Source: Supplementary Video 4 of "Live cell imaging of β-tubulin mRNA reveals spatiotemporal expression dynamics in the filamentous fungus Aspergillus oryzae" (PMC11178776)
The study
The authors tag the mRNA of btuA, the β-tubulin gene, with the MS2 system in living, multinucleate A. oryzae hyphae, and examine where and when it is present and how it behaves.

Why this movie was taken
It is the DMSO (solvent) control for a companion movie of hyphae treated with nocodazole, which blocks microtubule polymerization. Green is NLS-MCP-2×EGFP, which binds the 24 MS2-binding sites added to the endogenous btuA mRNA; tagged mRNA appears as dots in the cytoplasm. The unbound reporter is sent to nuclei, so green there is not by itself evidence of mRNA. Magenta is mCherry-NLS, marking nuclei. Microtubules are not labelled. Single merged-colour view of hyphae, widefield without a Z-stack, computationally cleared; tracking movies were taken within 50 µm of the hyphal tip. Grown at 30 °C for 20 h; 4.35 frames per second for about 20 s (printed clock in seconds). Scale bar 10 µm.

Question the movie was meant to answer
Do btuA mRNA dots move in the cytoplasm over about 20 s, and if so, how far and along what kind of path?

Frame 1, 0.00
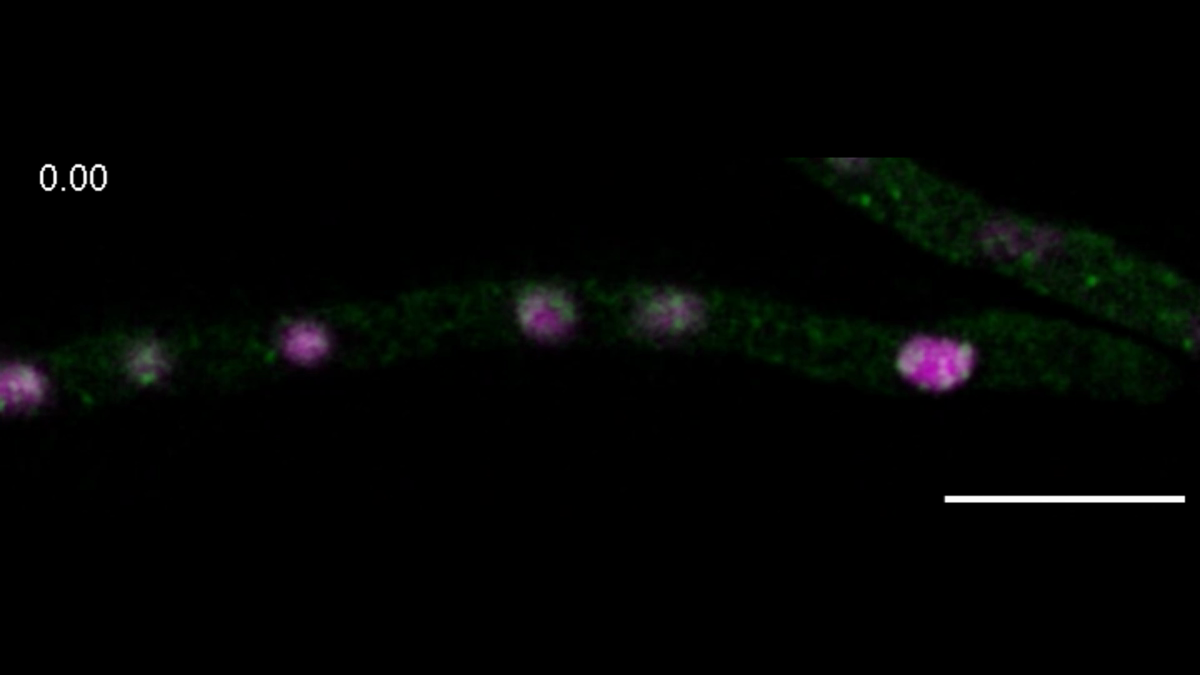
Two hyphae of *Aspergillus oryzae* are multinucleate tubes in which many nuclei share one cytoplasm. The longer hypha holds six mCherry-NLS nuclei roughly 5 to 11 µm apart, and its rounded end, probably the growing tip, lies about 10 µm beyond the leading nucleus. Nuclei transcribe btuA and export its mRNA; ribosomes then translate it into β-tubulin, which pairs with α-tubulin to build microtubules. In *A. oryzae* these tracks carry early endosomes both ways over long distances, and nocodazole stops them (PMC5693997); in *Ustilago* such endosomes also carry mRNAs (PMC9249222). A btuA transcript could therefore diffuse, drift with cytoplasmic flow, or ride a motor, and its path over 20 s should help separate these. This solvent control gives the baseline with microtubule polymerization not blocked by drug.

At the start, the cytoplasm of both hyphae carries fine, granular MCP-EGFP signal. A few brighter puncta, clearest in the neighbouring hypha, are the best candidates for tagged btuA mRNA; the fainter grain may mix single transcripts, unbound reporter and noise. Reporter inside nuclei mostly reflects NLS-driven import of free MCP, so it cannot be read as transcription. Nuclei differ in brightness, perhaps partly because some lie out of the focal plane. One frame cannot show movement.

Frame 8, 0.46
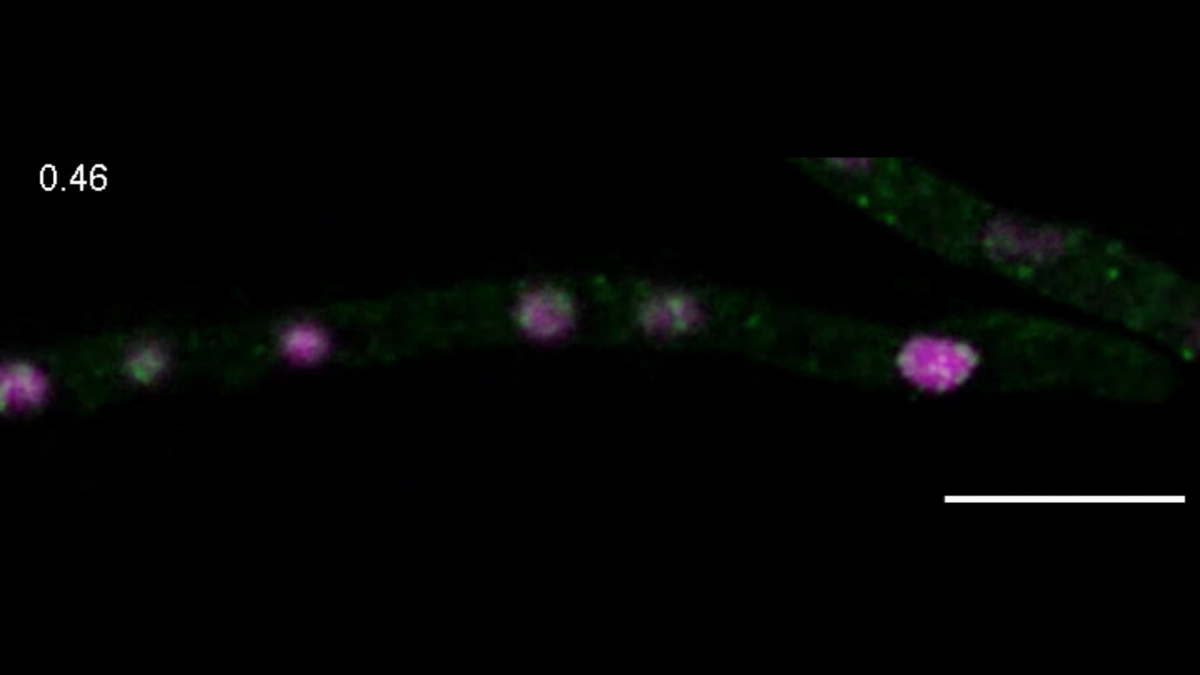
Tagged btuA mRNA particles already behave differently within half a second. In the neighbouring hypha, a punctum beyond the nucleus shifts about 0.9 µm, mostly along the hypha, in two unequal steps, if it is the same particle throughout. Another punctum near that hypha's edge moves less than about 0.2 µm, as does one in the longer hypha between the two leading nuclei. Neighbouring particles moving so differently, while nuclei hold position, argues against uniform cytoplasmic flow. The mobile one could be diffusing or briefly riding a motor; two steps cannot separate these. The still ones may be tethered or hindered by crowding.

Two puncta are clear beside the neighbouring hypha's nucleus at 0.23 s, but only one at 0.46 s; the other probably left the focal plane, and export cannot be inferred. Much of the initial grain has gone, so it was probably mostly noise rather than transcripts.

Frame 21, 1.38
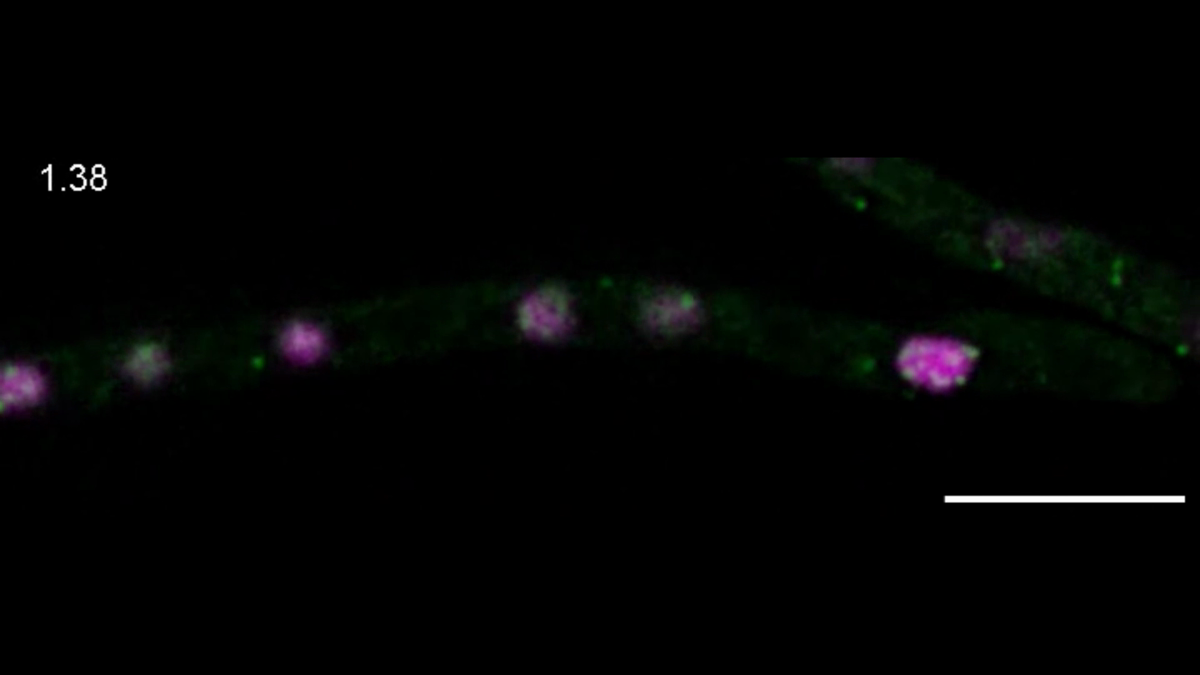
Tagged btuA mRNA particles keep mixing short shifts with near-standstill, and none shows a sustained directed run. In the neighbouring hypha, the punctum beside the nucleus appears to move about 1.2 µm along the hypha: roughly 0.7 µm in the first step, then slowing until it barely shifts in the last. A fainter dot near its starting point at 0.69 s leaves that first step open to mistaken identity. If it is one particle, the jump and stop fit diffusion into a confined spot beside the nucleus, or a brief motor ride ending in tethering.

Beyond that nucleus, two puncta fade, return as one elongated spot and end about 0.6 µm apart across the hypha, probably two transcripts moving through the focal plane rather than joining or splitting.

In the longer hypha, the particle between the two middle nuclei stays within about half a micrometre. Another, farther from the tip, disappears and returns at nearly the same place, so a lost dot need not mean decayed mRNA. The nuclei hold position, again giving no sign of bulk flow.

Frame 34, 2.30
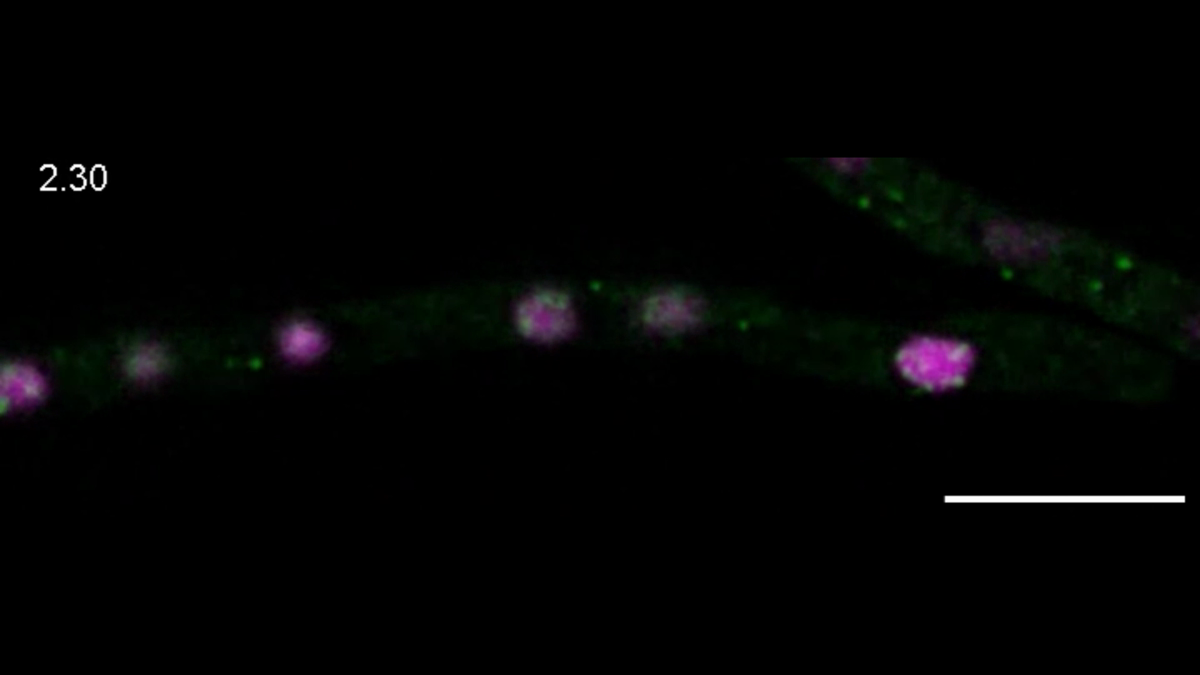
The btuA mRNA particles keep wandering locally, changing direction and step size, which looks more like hindered diffusion than motor-driven travel. Beyond the neighbouring hypha's nucleus, two puncta remain distinct from 1.61 s, supporting two separate particles, although their link to the earlier pair is ambiguous. One shifts about 0.7 µm, mostly across the hypha, barely moves in the next step, then steps back about 0.5 µm. Such reversals across the tube would be odd on microtubules, which usually run lengthwise in hyphae.

The particle beside that nucleus creeps about 0.5 µm along the cell edge in small steps, so it is slowed rather than firmly tethered. In the longer hypha, the particle between the middle nuclei stays within about 0.5 µm. Farther from the tip, a dot lies up to about 0.9 µm away from that particle's usual spot at 2.07 s, and at 2.30 s a dot is back near its start. Two dots are visible there at 2.07 s, so this may be one caged particle that strays and returns, or two particles passing through focus.

Other dots appear and vanish, probably by crossing the focal plane; synthesis or decay cannot be inferred.

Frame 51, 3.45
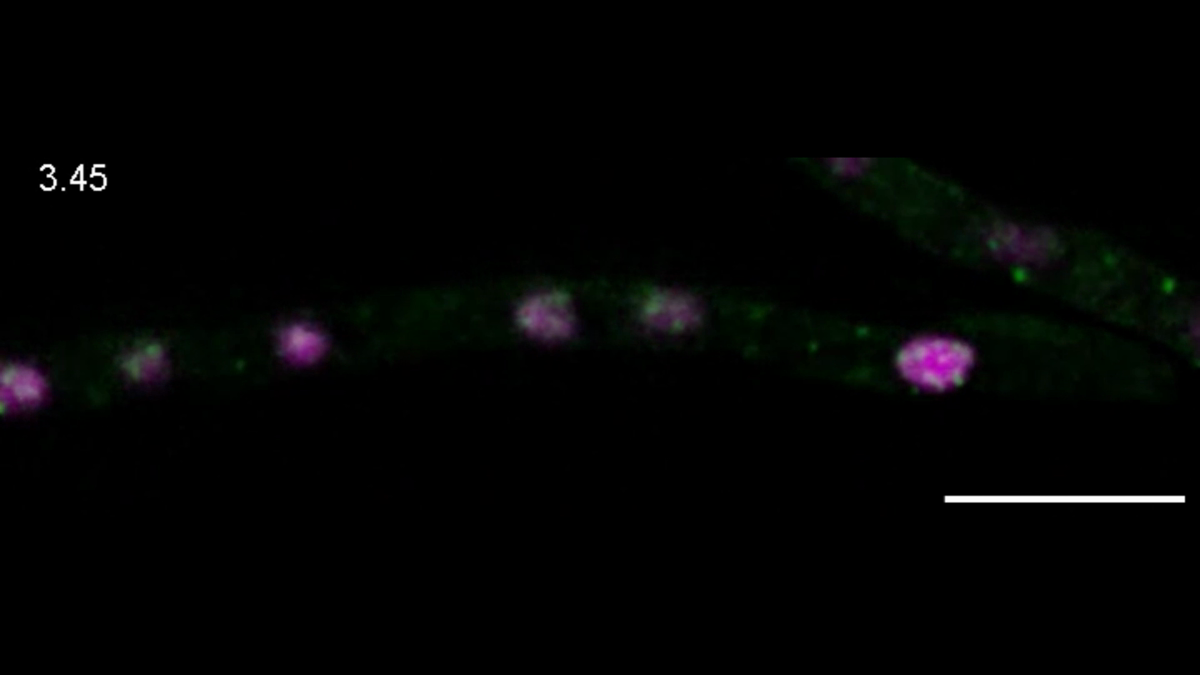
The btuA mRNA particles still wander locally, with no sustained run in either hypha. In the neighbouring hypha, the particle beside the nucleus hardly moves at first, creeps about 0.5 µm along the nucleus-facing cell edge, then nearly stops. At 2.99 s it has a tail reaching under the nucleus, and afterwards it is one compact, brighter spot. This could be a fast move blurred within one exposure, a second transcript passing close by, or a shift in focus; it does not show two mRNAs joining.

Farther on, two puncta are bridged across the hypha at 2.76 s, about 1.2 µm apart, probably from rapid motion or a third particle. A bright dot about 2 µm beyond appears at 3.22 s and stays until 3.45 s, but a fainter dot remains near the old position, so a 2 µm run is doubtful.

In the longer hypha, the particle between the middle nuclei is lost after 2.30 s, while dots appear nearer the leading nucleus. Entry into focus explains these at least as well as transport, as nuclei stay put.

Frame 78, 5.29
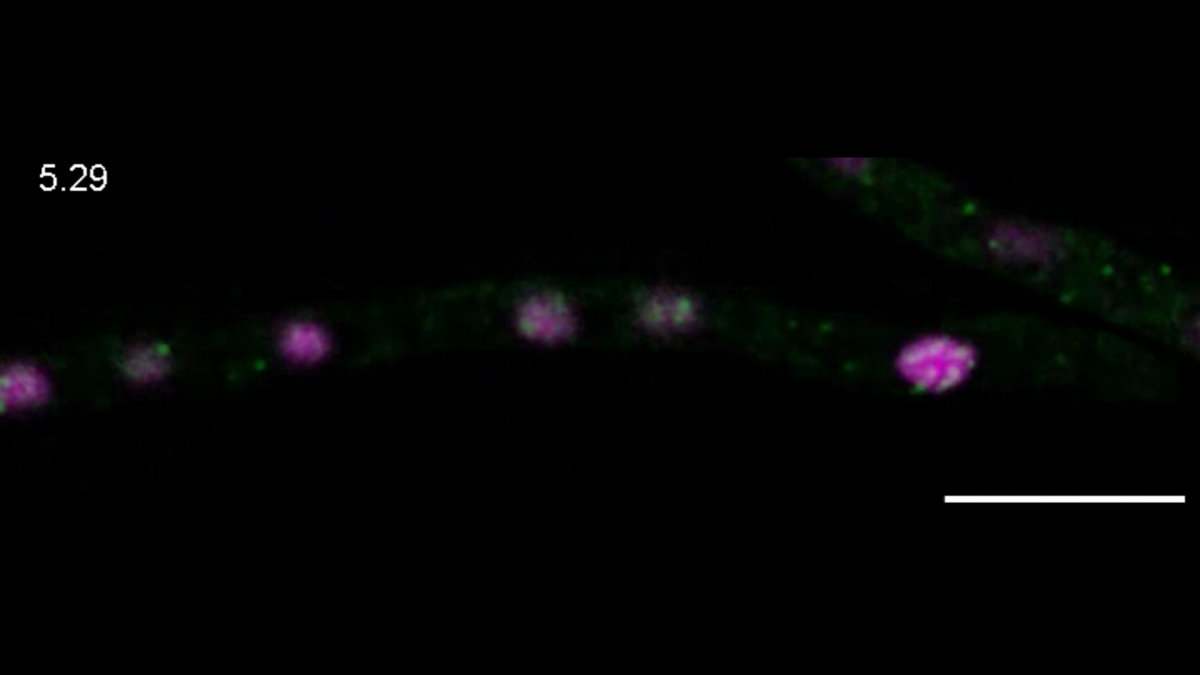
The btuA mRNA particles still spread by short, irregular steps, and the bright spot beside the neighbouring hypha's nucleus now looks like two transcripts. At 3.68 s it has resolved into two puncta about 0.8 µm apart. One hardly moves over the next step, while the other shifts about 0.5 µm farther along the cell edge and dims; both are then lost, probably out of focus. This favours the earlier suggestion of a second transcript passing close by.

On that nucleus's other side, a particle near the opposite cell edge creeps about 0.5 µm and stalls. A small dot at the nuclear margin stays fixed, but NLS-driven reporter makes its identity uncertain.

In the longer hypha, the particle farther from the tip has shifted about 0.8 µm toward the tip, so it is not firmly caged. Behind the leading nucleus, another moves about 0.9 µm away from the tip in two steps from 4.37 to 4.83 s. This could be a brief motor ride, but diffusion can also give two like steps. Opposite directions in one hypha argue against bulk flow.

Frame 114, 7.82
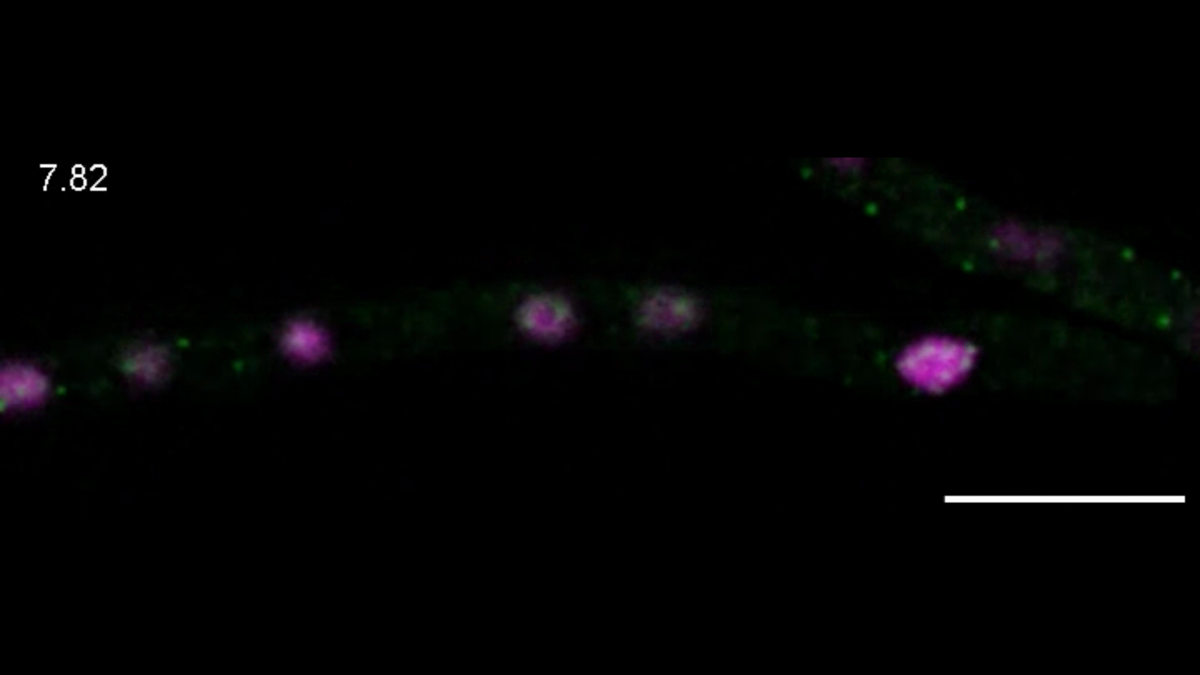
One tagged btuA mRNA particle now makes the best candidate for a directed run so far. From 6.44 to 7.82 s it slips past the neighbouring hypha's nucleus along the cell edge, with no visible reversal, covering about 2 µm at roughly 1.4 µm/s. That is farther than most nearby transcripts go in the same time, and fungal motors can move cargo this fast, so it was possibly riding one; a rare diffusive excursion remains possible. From 5.75 to 6.21 s another particle farther along the same edge moves about 1.2 µm the same way and is then lost beside it, so the runner's earlier identity is ambiguous.

Flow is unlikely to explain this. Beyond the nucleus, a particle moves about 1 µm toward the nucleus from 5.75 to 6.44 s, then reverses by about 0.7 µm. Another on the nucleus's far side stays within about half a micrometre throughout, and the nuclei hold position.

In the longer hypha, one particle drifts about 0.8 µm back, away from the tip. Another shifts a similar distance tipward off the margin of the second nucleus from the rear, wandering back and forth as it goes; without depth information, this cannot be called export.

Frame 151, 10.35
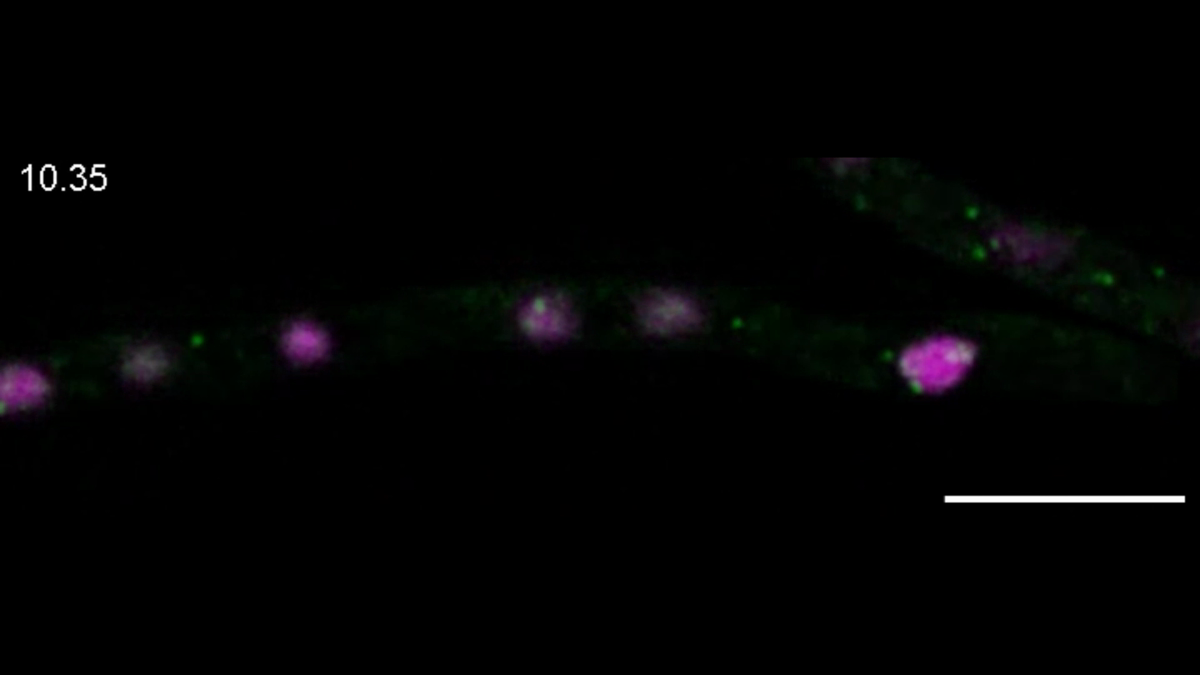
The candidate directed run does not continue: that btuA mRNA particle stalls beside the neighbouring hypha's nucleus, barely moving from 7.82 to 8.51 s. Two or three puncta then crowd that spot and its identity is lost. Any motor ride was therefore brief, and chance diffusion ending in a crowded or tethering site remains as likely.

Other transcripts also step and pause. On the far side of that nucleus, a particle holds still, shifts about 0.7 µm away from the nucleus by 8.97 s, then stays nearby. Beyond the nucleus, another drifts about 0.6 µm toward it and settles, if correctly matched.

In the longer hypha, a particle appears ahead of the second nucleus from the tip, moves about 0.5 µm tipward, then hardly shifts for almost a second. It probably came into focus, so export cannot be inferred. Farther back, one particle nets only about 0.5 µm tipward, with a reversal. Net shifts below a micrometre in 2.5 s, while nuclei hold position, favour hindered diffusion with transient tethering over flow.

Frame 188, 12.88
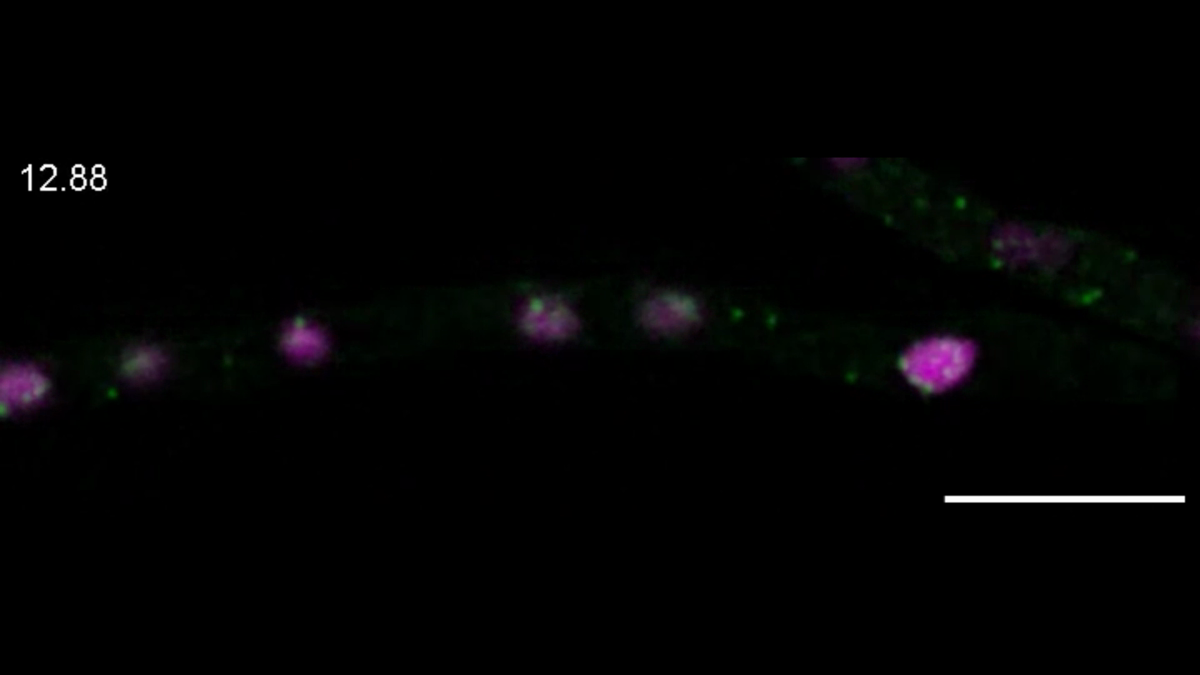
One btuA mRNA particle now makes the clearest directed run yet. In the longer hypha, the particle that had been wandering back and forth ahead of the second nucleus from the rear switches abruptly near 10.6 s and crosses the gap to the next nucleus, moving tipward at every step. It covers roughly 4.5 µm from 10.58 to 12.88 s, about 2 µm/s, and ends over that nucleus's margin. A second punctum lies within 0.8 µm at 10.81 and 11.04 s, but both are visible together and then separate, so the runner is probably matched correctly.

The neighbouring punctum instead shifts about 0.7 µm across the tube, then barely advances, while nuclei hold position. Bulk flow is therefore unlikely, and repeated steps one way favour motor transport over diffusion. Possibly a kinesin carried it along microtubules, perhaps hitchhiking on an endosome as in *Ustilago*; neither is labelled here. This weakens the earlier view that hindered diffusion explains nearly all movement.

Elsewhere, a particle between the two leading nuclei stays within about half a micrometre. In the neighbouring hypha, one creeps along the edge beside the nucleus, while crowded puncta rearrange too fast to trace.

